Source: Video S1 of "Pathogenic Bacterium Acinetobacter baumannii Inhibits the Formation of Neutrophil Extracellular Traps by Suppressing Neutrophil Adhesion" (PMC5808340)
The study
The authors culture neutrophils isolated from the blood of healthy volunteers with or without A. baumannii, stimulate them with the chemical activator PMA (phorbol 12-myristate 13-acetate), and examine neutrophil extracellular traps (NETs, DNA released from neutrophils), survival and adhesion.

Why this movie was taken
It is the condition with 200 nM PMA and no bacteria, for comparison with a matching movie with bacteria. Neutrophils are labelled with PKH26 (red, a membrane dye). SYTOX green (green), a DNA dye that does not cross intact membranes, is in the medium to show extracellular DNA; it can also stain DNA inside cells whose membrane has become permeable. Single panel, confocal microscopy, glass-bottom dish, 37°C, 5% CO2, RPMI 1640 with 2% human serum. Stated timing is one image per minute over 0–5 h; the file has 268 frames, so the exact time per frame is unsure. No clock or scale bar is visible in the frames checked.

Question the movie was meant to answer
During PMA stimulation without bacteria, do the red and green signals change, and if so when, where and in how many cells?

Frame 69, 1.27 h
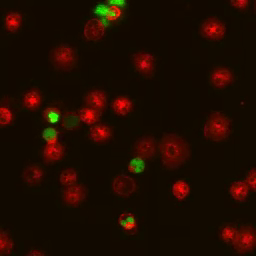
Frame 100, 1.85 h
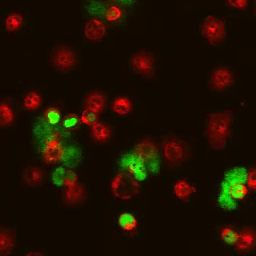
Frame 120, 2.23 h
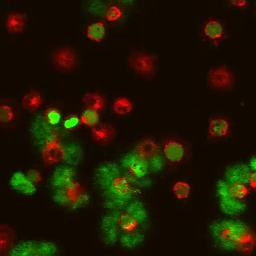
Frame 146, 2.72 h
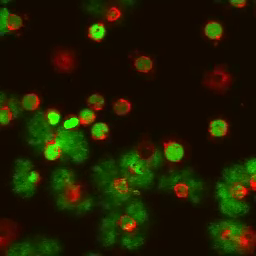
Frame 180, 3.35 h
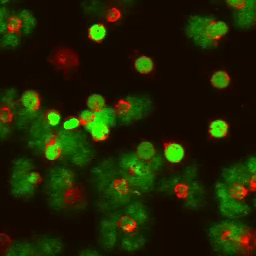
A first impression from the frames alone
A non-expanding, partly bilobed type of cell death in an adjacent pale pair, possibly eosinophils or an already dying subset. Frames: both cells are faint in PKH26 at 0.00 h. One shows a dim SYTOX patch at about 0.99 h and a compact bright mass by 1.14 h. The other is a dim, roughly cell-wide SYTOX disc at 1.27 h, then a smaller, intensely bright two-lobed body by 1.42 h. This is the reverse of the filling and spreading seen in other cells, and the shapes hardly change until 5.00 h. Established knowledge: eosinophils have bilobed nuclei and can contaminate neutrophil preparations; apoptotic or necrotic neutrophils can also keep condensed DNA. Inference: these may be another cell type, or neutrophils lacking the oxidant and protease programme that loosens chromatin. Saturation hides internal detail.

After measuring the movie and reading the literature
Two early-dying cells keep small compact nuclei
In a film of activated white blood cells, two neighbouring cells (2 of 22 followed) let in the DNA dye within a few frames and kept their DNA in a small bright body, which looks like ordinary leaky-membrane death, although the cause was not tested.

What cannot be tested comes first: there is no cell-identity marker, no death marker, no unsaturated data and no unstimulated film without bacteria. The cause of what follows is therefore inferred.

A neutrophil making traps under PMA normally swells its nucleus before its membrane bursts (PMC6138659). Many cells here follow a compatible course: a round green disc brightens slowly and may then spread. Two touching cells, 2 of 22 followed, behave differently in one firm respect. They go from just visible to near saturation in 4 frames; the 14 comparison cells that reached that level took 18-110, and 6 never did.

Cell A lights up at frame 53 in a hole already dark in red. Cell B follows at frames 67-70, showing two lobes with bright rims inside a wider red outline before the signal clips. Their final areas are 138 and 139 px, against 215-315 px in isolated discs. B contracts from 139 to 77 px by frame 90. Clipping would oppose this, but tilt in a single plane could contribute.

Several measurements count against a separate class. Three other cells open before B. Four retained discs also never release in the film. Another cell, c18, drops from 134 to 100 px before spreading. At a fixed threshold several dimmer objects are as small. In Video 2 rises as short as 9-15 frames occur by a similar, not identical, measure.

Parts of the first description also fail. Only B is pale; A is 9th dimmest of 32 objects. B's first disc is a third of the cell's area. A enlarges rather than condenses, and both look larger late on, when saturation forbids a conclusion.

The best reading, at about 65%, is early membrane failure before the chromatin loosened, with DNA kept inside. Unfinished trap death is the main rival. Eosinophils remain possible, given purity of >95%, but the authors' own PMA sample contains two-lobed neutrophils and no extra green precedes onset. An oxidant or protease defect is untested.

No clear repeat with onset seen was found in 2 other films. The paper displays the pair in Fig. 2A without comment, and Fig. 1A has small bright nuclei among swollen ones. The nearest paper, PMC5529471, already separates small retained SYTOX-positive neutrophils from traps. What is left is one followed pair in PMA, a modest reminder that SYTOX signal is not all trap DNA.

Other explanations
1. Contaminating eosinophils dying lytically, about 12%. For: B is two-lobed and pale; purity is only >95%; eosinophil lysis with retained lobes is known from electron microscopy. Against: A is not pale or clearly two-lobed; no excess green before onset (about 10-11, like other cells and background; a weak test with no positive control); two lobes also occur in the authors' neutrophils. Purified eosinophils on PMA release traps from about 2 h, which neither supports nor excludes early lysis. Needed test, not possible: Siglec-8/CD16.
2. Slow or unfinished NETosis, the low end of a continuum, about 15%. For: overlaps in size and retention with other cells, c18 was also small before spreading, both bodies later look larger. Against: 4-frame rise, lobes visible at entry in B, small for over 3 h. Needed test: unsaturated raw data.
3. Neutrophils lacking oxidant or protease activity, about 3%. Nothing here tests it, and it does not explain the abrupt leak.
4. Focus, tilt or display artefact, about 5%. Against: lobes are seen unsaturated, clipping opposes the shrinkage, no abrupt focus shift. For: single plane, so tilt could contribute to B's shrinkage.

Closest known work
Nearest: PMC5529471 (opened). Live imaging separates SYTOX-positive neutrophils with small intracellular DNA (40-55 um2) from NETs (>68 um2); some stay positive without release. Same: retained compact DNA after membrane leak. Differs: mainly S. aureus toxin. Left as new: only the followed example in PMA, with contraction of a two-lobed nucleus in one cell.
PMC5423591 (opened): DNA stays in necrotic or apoptotic cells; PMA NETosis starts with nuclear swelling.
PMC6138659 (opened): PMA chromatin swells before rupture; the contrasting course.
PMC10285529 (opened): permeabilised-cell class, gradual permeabilisation.
PMC11882434 (opened): live eosinophil trap death, PMA from about 2 h; decondensed and released.
PMC12022494 (opened): eosinophil cytolysis without traps, lobes kept; tissue electron microscopy, not live.

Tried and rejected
Paleness as marker of fate: A is not pale, and the pale region near (138,159) holds c14, which fills and spreads. Early onset, retention, onset patch size and transient shrinkage as markers: each overlaps with other cells. Fixed-threshold area: does not separate from dimmer discs. Pre-onset green as an eosinophil sign: no excess, weak test. Saturation as the cause of B's shrinkage: wrong direction. Ring test of B: 15 px and possibly contaminated by a neighbour's cloud from frame 72, support only. Late growth as true swelling: inseparable from clipping. Areas of c6, c8, c10, c11 not used because clouds merge.

